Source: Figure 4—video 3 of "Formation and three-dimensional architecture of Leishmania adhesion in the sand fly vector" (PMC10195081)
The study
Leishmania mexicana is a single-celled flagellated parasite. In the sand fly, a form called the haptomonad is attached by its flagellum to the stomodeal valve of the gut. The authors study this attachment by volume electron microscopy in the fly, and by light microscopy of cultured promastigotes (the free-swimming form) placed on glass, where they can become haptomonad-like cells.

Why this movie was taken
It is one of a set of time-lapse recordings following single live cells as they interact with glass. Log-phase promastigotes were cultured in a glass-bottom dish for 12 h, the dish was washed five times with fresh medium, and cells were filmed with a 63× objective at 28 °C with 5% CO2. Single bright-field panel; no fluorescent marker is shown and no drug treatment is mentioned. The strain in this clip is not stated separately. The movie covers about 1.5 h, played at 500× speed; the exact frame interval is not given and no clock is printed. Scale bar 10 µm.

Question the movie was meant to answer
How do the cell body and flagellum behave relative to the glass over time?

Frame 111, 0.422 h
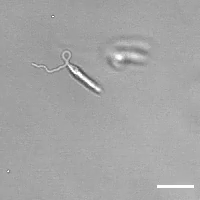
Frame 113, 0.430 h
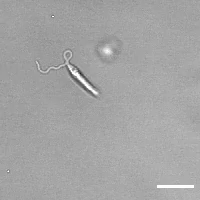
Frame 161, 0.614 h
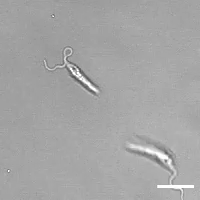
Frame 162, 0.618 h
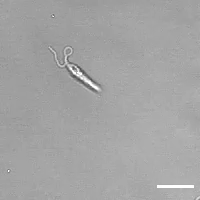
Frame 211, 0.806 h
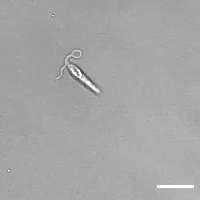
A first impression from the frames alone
The flagellum pairs with itself into a racket-shaped fold that tightens, partly relaxes and opens without damage. Seen: a simple loop at the base becomes a loop on a 2–3 µm stem that looks like two side-by-side strands. The free outer part drops to about 5 µm near 0.806 h, recovers to 6–7 µm, and the fold later opens into a normal-looking flagellum. Inference: the flagellar membranes may adhere to each other reversibly, like a zipper. The non-monotonic course suggests a tug between adhesion and beating or bending strain rather than one-way progress. The background does not describe this structure.

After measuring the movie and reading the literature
Parasite flagellum folds into a reversible racket
While stuck to glass at one spot, one Leishmania parasite folded its flagellum into a racket with a two-strand handle, then opened it again; the source paper already shows this loop and its reversal, and what holds the two strands together remains untested.

What could not be tested comes first: no membrane contact between the strands can be seen in this bright-field movie, so self-adhesion remains an inference from one cell and one release event.

Leishmania promastigotes settling on glass attach by the flagellum. In this movie one cell folds its flagellum into a racket, keeps a closed loop for about 50 minutes, then opens it and leaves. The first reader's description is largely right.

The handle is two strands. In 23 traced frames the stem grows from 0.8 to 3.3-3.4 µm at 0.79-0.86 h while the free part falls from 10.8 to 4.8 µm, and both then reverse. The stem is brighter than the free strand in 23 of 23 frames by 1.47-3.21 times, above the 1.17-1.36 of open flagella in 3 control frames. The flagellum reopens to 16.2 µm against 16.7 and 17.9 µm before. Against a perfect fold: the free-stem slope is -1.3 instead of -2, and the summed length drifts down by 2.6 µm per hour to frame 276, so slight shortening or a hidden base segment is possible. The loop itself does not tighten; it widens slightly.

What holds it? Within ±1 px, one spot on the glass was covered by flagellum in 30 of 30 distinct frames before the loop, and on to frame 311. The simplest reading is the authors' own: the flagellum slides through an adhesion point until the cell front arrives, leaving a loop. Two facts hint at mutual sticking as well. The stem stays paired while the loop swings through about 93°, and the loop stays closed in frames 312-322, when no place outside the body is covered in every frame. But that late loop is a crossing, and glass contact may persist. I give mutual adhesion about 40-45%. The proposed tug with beating cannot be tested at this frame rate.

The racket appears in 2 of 3 cells filmed in the movies opened. The other one has a weaker brightness rise (1.09-1.66) and does not reopen.

The paper already has most of this: loops in 7 of 10 cells, 3 of 10 detaching, this movie as Figure 4C, and two-strand stems in Figure 4B and 4D. Supplements 1-3 of Figure 4 add nothing on the stem. Matched passages of three related papers do not mention it, nor do title and abstract searches. What remains new is small: the stem's time course and the loop persisting off its anchor, in one cell.

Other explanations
(a) The glass anchor holds the base of both strands and their stiffness or beating keeps them close, no mutual adhesion. For: anchor predates the loop and lies at the base of the stem. Against: parallel stem about 3 µm long with a small steady loop; loop closed off the anchor. No mechanical model was run. About 40%.

(b) Strands bridged by matrix or membrane streamers. For: streamers are shown by the paper. Against: none resolved here. About 15%.

(c) Single edge-on strand or pure flagellar shortening. Against: brightness ratio above control in 23 of 23 frames, reopening to 16.2 µm. The downward drift in total length allows slight shortening as well, but not as the main cause. Below 5%.

(d) Second flagellum: one open flagellum before and after. Below 2%.

(e) Drift, focus or repeated frames: duplicates removed, drift small. Below 2%.

(f) Snagging on the speck at (77,70): present before and after, about 3.5 µm from the fixed spot. Below 5%.

Tug between adhesion and beating: untested; frames about 14-17 s apart cannot show the beat.

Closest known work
Nearest: PMC10195081 (source, passages and figures opened): same cell, loop, reversal, and two-strand stem in figures. Left over: the time course of the stem, and the loop staying closed after the fixed spot is lost, each in 1 cell.
PMC11322530 (opened, matched passages): adhesion proteins gather at a fixed adhesion start point; no paired loop in those passages.
PMC13416946 (opened, matched passages): KIAP4 at adhesion spots; no folded flagellum in those passages.
PMC11520290 (opened, matched passages): Crithidia adhesion and flagellar shortening; no loop in those passages.
PMC9658670 (opened, matched passages): simulated self-attracting filaments form hairpins that unzip under force; analogy only.
Searches 17-20, 30-32 and 36 gave no report of one flagellum reversibly pairing with itself, in titles and abstracts only.

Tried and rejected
Two automatic skeleton tracings failed (a check returned nothing; a check traced the cell body in many frames) and were replaced by hand-placed points. 'Tightens' rejected: the loop perimeter does not shrink. Strict length conservation narrowed to approximate, given the downward trend. Strong claim of an exact fixed point narrowed to ±1 px. Single strand, second flagellum, speck snagging and drift rejected on the measurements.

